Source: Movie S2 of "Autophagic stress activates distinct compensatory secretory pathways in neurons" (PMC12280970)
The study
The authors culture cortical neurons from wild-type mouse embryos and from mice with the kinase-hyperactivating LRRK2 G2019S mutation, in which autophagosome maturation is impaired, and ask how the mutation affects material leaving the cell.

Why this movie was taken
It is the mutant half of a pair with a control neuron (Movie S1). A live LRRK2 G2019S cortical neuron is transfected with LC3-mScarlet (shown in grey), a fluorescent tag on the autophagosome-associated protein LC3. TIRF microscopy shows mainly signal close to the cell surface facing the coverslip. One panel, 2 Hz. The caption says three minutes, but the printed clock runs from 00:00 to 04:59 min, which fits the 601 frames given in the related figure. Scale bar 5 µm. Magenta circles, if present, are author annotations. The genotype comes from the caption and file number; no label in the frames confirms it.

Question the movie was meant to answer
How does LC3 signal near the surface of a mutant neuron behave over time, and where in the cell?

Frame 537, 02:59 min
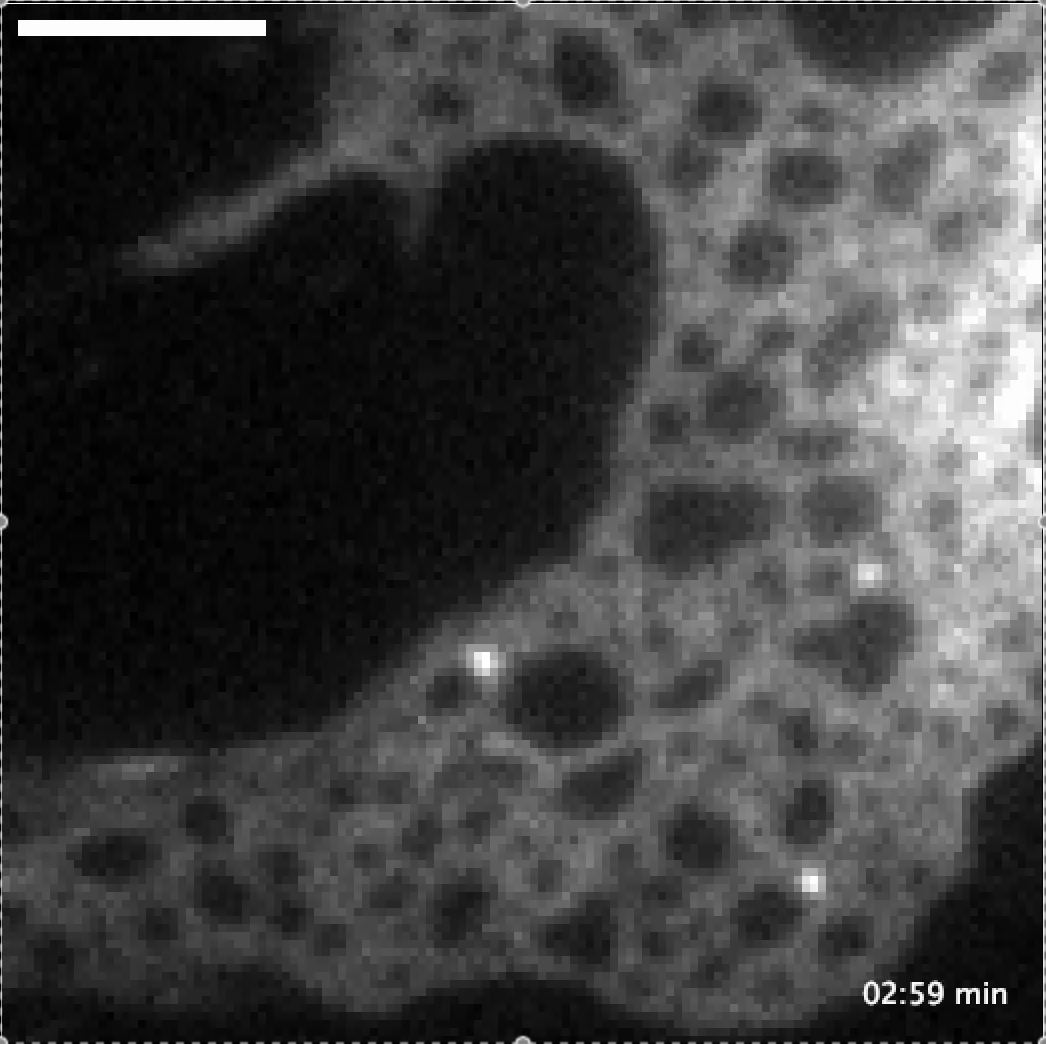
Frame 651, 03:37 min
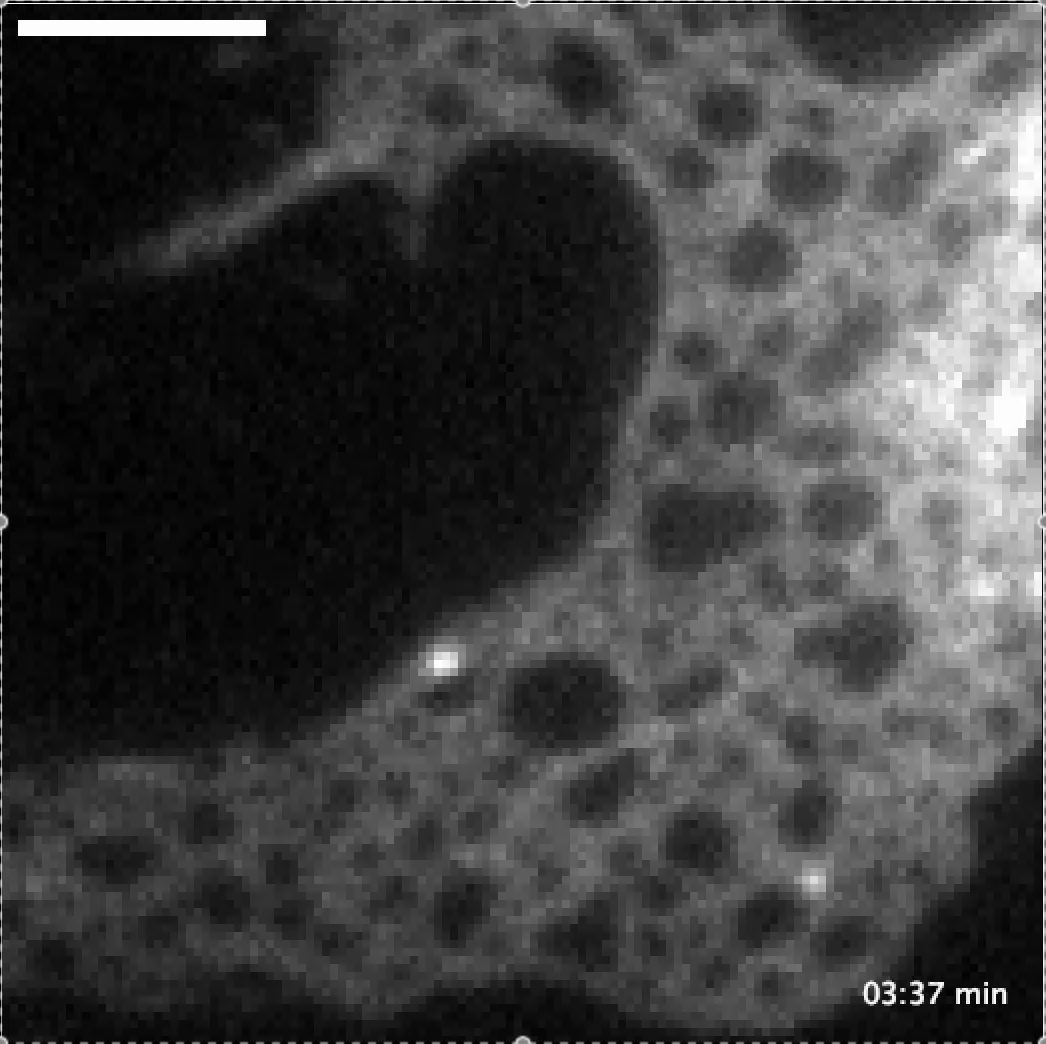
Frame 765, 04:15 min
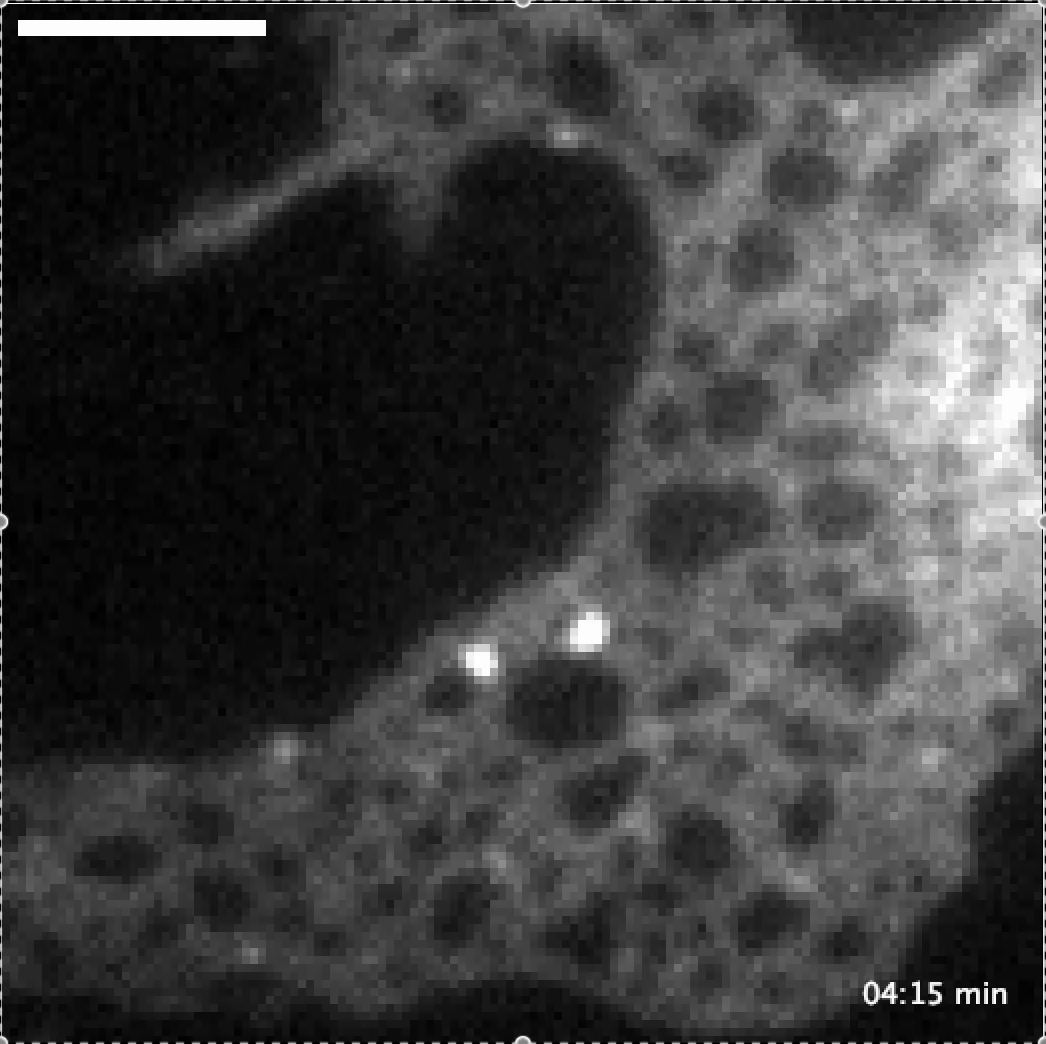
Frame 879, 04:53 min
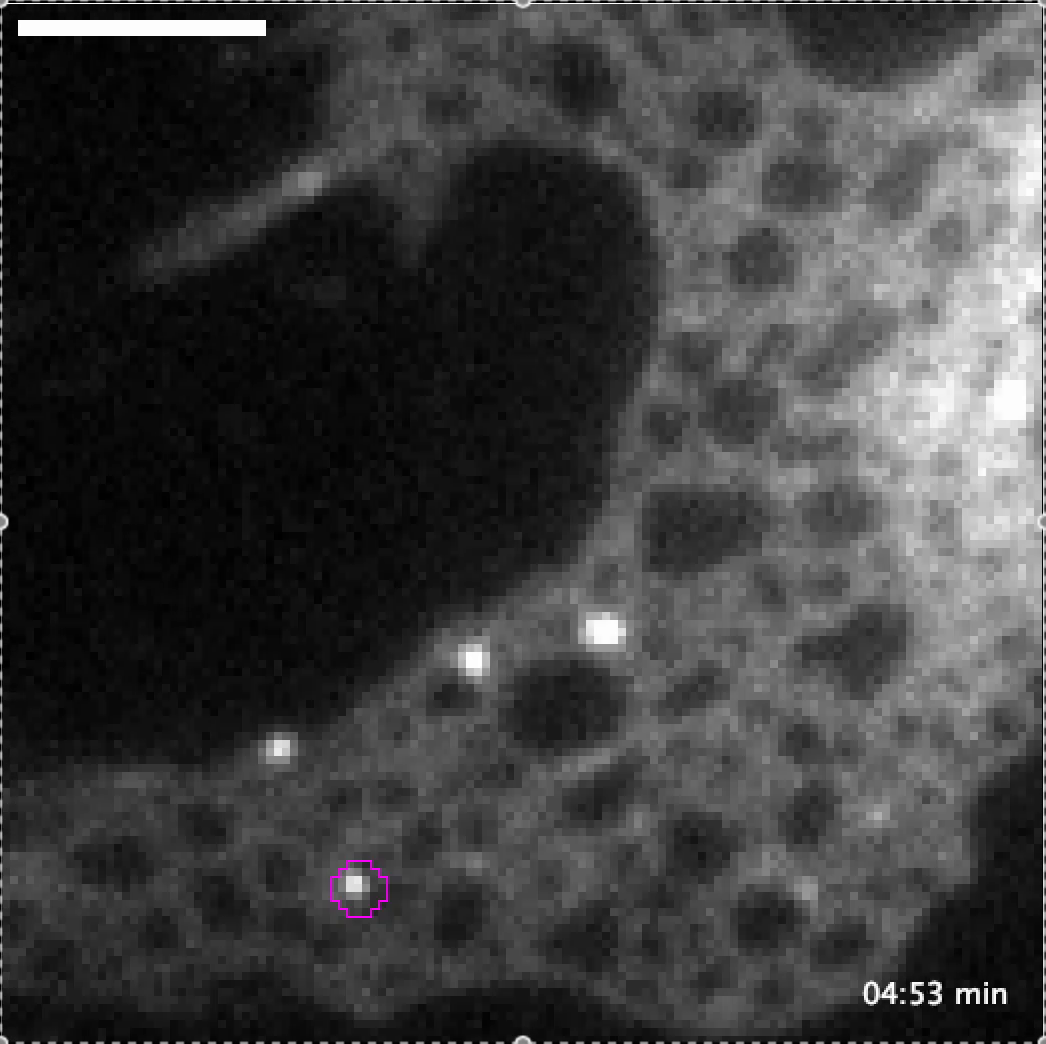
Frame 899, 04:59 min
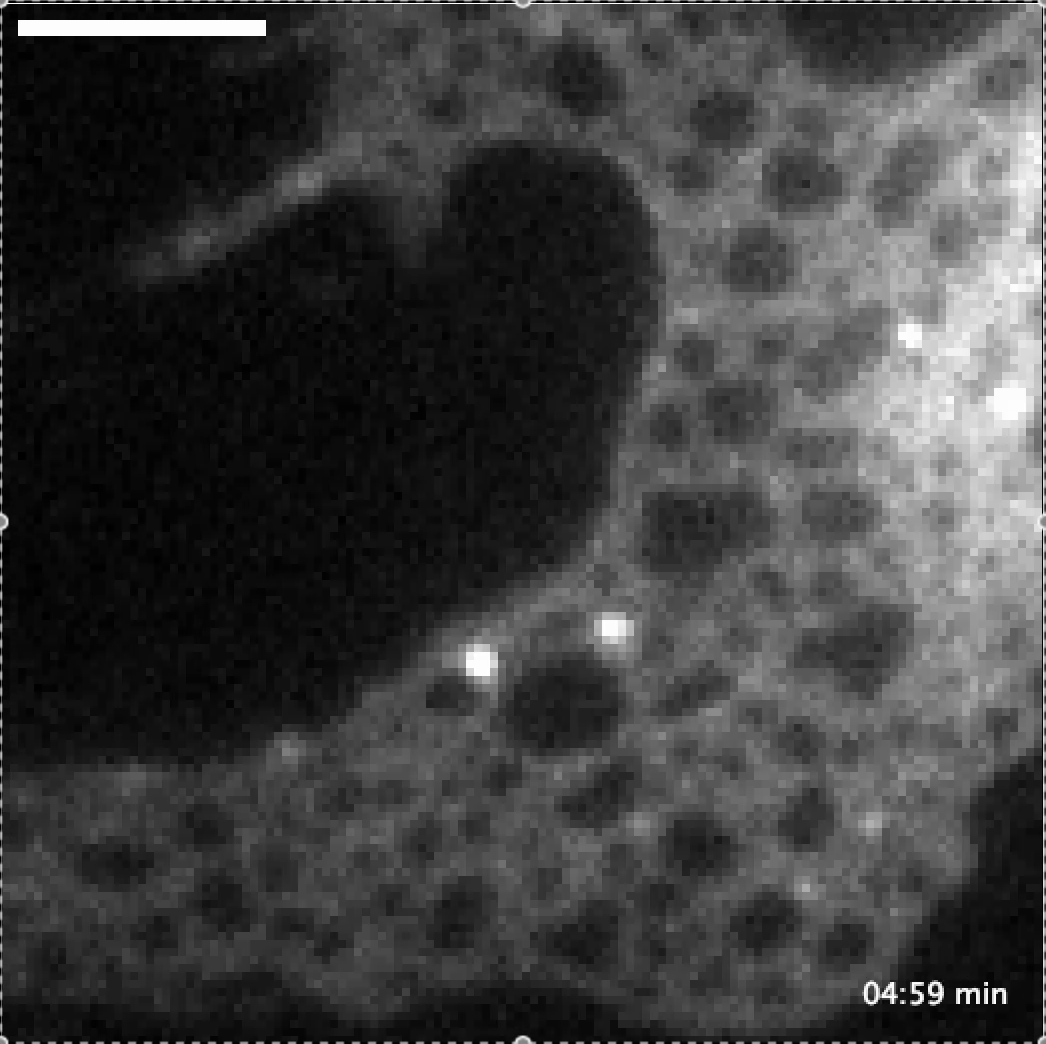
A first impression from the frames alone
Three circled LC3 bursts at nearly one site within about 90 seconds, after a long silence there. The notes place bursts at 03:26, 04:02 and 04:50 within about 0.7 µm, the last two about 0.2 µm apart; the sampled frames show the circled spots at 04:08 and 04:53. No circled event occurs here in the first 200 s. Each brightens and is lost in place, with no visible spreading cloud. Inference: either several organelles use a newly active release or docking site, or one organelle repeatedly rises into the TIRF layer. The first would be a secretory hotspot; the second would mean one organelle is counted three times as secretion.

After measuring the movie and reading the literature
LC3 spot flashes twice at one membrane site
In one mutant neuron, two of three circled LC3 flashes occurred about 40 seconds apart at the same point and the third 0.75 µm away; the movie cannot tell whether one organelle came into view again or several released their contents.

First, what cannot be settled: nothing in this movie reports fusion or depth, and the one test of a single wandering organelle that could be run did not support it. The case is three circled flashes in one LRRK2 G2019S neuron imaged with LC3-mScarlet by TIRF.

All three flashes, where the lower process joins the broad region, are real. Each rises well above local noise, and the patch shows nothing comparable in the first 200 s. The geometry needs correcting. After drift correction the second and third (241-254 s and 291-294 s) coincide within 0.06 µm. The first (205-209 s) lies 0.75 µm away and shifts about 0.17 µm while bright. So two of three share a point.

Each flash brightens over one to three seconds and is lost in two seconds or less; the third disappears within one sample. No spreading halo is resolved, though a fast one could be missed. The paper's example trace decays over tens of seconds. Two of three flashes, visible for about 5 and 3 s, are shorter than the 10 s minimum in the caption, although they meet the supplement's five-frame rule.

Between flashes, dim LC3 puncta appear within about 1.2 µm, and some pass through or beside the shared point. This suggests an organelle wandering and re-entering the evanescent field at a preferred resting point, my leading reading at about even odds. The evidence against is substantial: 11% of sham boxes are as active, puncta just before and after each flash are no more frequent than at matched sham places, and other bright spots have them as often. The track has gaps and peaks are saturated.

Several organelles using one local site remains possible. Chance is unlikely but not excluded: 0.12-0.27 such pairs are expected if positions follow where puncta are found. Repeat appearances also exceed uniform chance in the control neuron (36 of 104 spots, against 19 of 97 here), so recurrence is not evidence of a mutant effect or of secretion.

The paper reports regional enrichment and time-coloured clusters; I found no same-site analysis. The nearest opened study shows consecutive receptor release at one spot in neurons (PMC4217495). What is left as new is the same pattern for an LC3 tag, in one neuron, with the cause untested. Its value is a caution: stationary LC3-mScarlet flashes may count one organelle more than once. A pH-sensitive luminal cargo, with alternating deeper illumination, would decide.

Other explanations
1. Several organelles using a local docking or release site (the reader's first option; the paper's view of such flashes is secretion): about 30%. For: 0.06 µm coincidence of 2 of 3 flashes; long silence first; reported somatodendritic enrichment; the flanking-puncta test does not favour a single wandering organelle. Against: no resolved spreading signal; 2 of 3 flashes are shorter than the caption's criterion.

2. Chance coincidence of unrelated puncta along shared routes: about 10%. Expected pairs within 0.1 µm among 30 bright tracks: 0.06 for uniform placement, 0.12-0.27 when positions follow where puncta are found. So it is unlikely, not excluded, and the pair was picked after the fact. Other close tracker pairs occur at (71,79) and (116,94), though some may be one persistent spot split by the tracker.

3. Kiss-and-run, one organelle fusing more than once: about 8%. For: precedent in neurons. Against: mScarlet is little changed by pH (established knowledge), so the signal should not vanish between flashes unless the organelle also retreats.

4. Imaging artefact: under 2%. Drift is smooth, about 1.2 native px over the movie; no duplicate frames; the cursor at frames 799-801 is well below the site.

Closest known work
Nearest: PMC4217495 (opened, passages): TIRF in cultured neurons; one vesicle closes and reopens for consecutive receptor release at the same location, described as a hot-spot and not randomly distributed. Same: consecutive events at one site in neurons, possibly one organelle. Different: TfR/B2AR/GluR1 with pHluorin reporting fusion, not LC3; fluorescence there stayed above background between events. Left as new: the same pattern for an LC3 tag, in one neuron, without proof of fusion.
PMC12280970 (source, opened) and preprint PMC11580983 (opened, passages): same assay; region-scale enrichment; no same-site analysis found.
PMC12077462 (opened, abstract and introduction): amphisome ATP secretion at focal adhesion sites, VAMP7-dependent; HeLa; no repeat timing in the parts read.
PMC10883806 (opened, passages): HSV-1 particles exit at preferential exocytosis sites; different cargo and cells.
PMC5839777 (opened by word search): nothing on repeated sites returned.

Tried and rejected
Drift, splices and cursor as causes: rejected. Peak brightness as organelle identity: not possible, display clipped at 255. Fusion halo: none seen, weak power at 0.67 s sampling. Residual signal at the B/C point between flashes: none (2.3-8.9 levels, at or below the earlier 10.7-11.4). Flanking dim puncta as proof of one wandering organelle: not supported against sham places; before A there were none. 14 other bright stationary spots had flanking puncta at least as often (mean 0.68 before, 0.73 after), so flanking is ordinary here. Clustering as mutant-specific: not supported, the control shows at least as much recurrence. Coincidence by chance: uniform null 0.06 pairs, density-weighted 0.12-0.27, so the uniform value overstated the case.

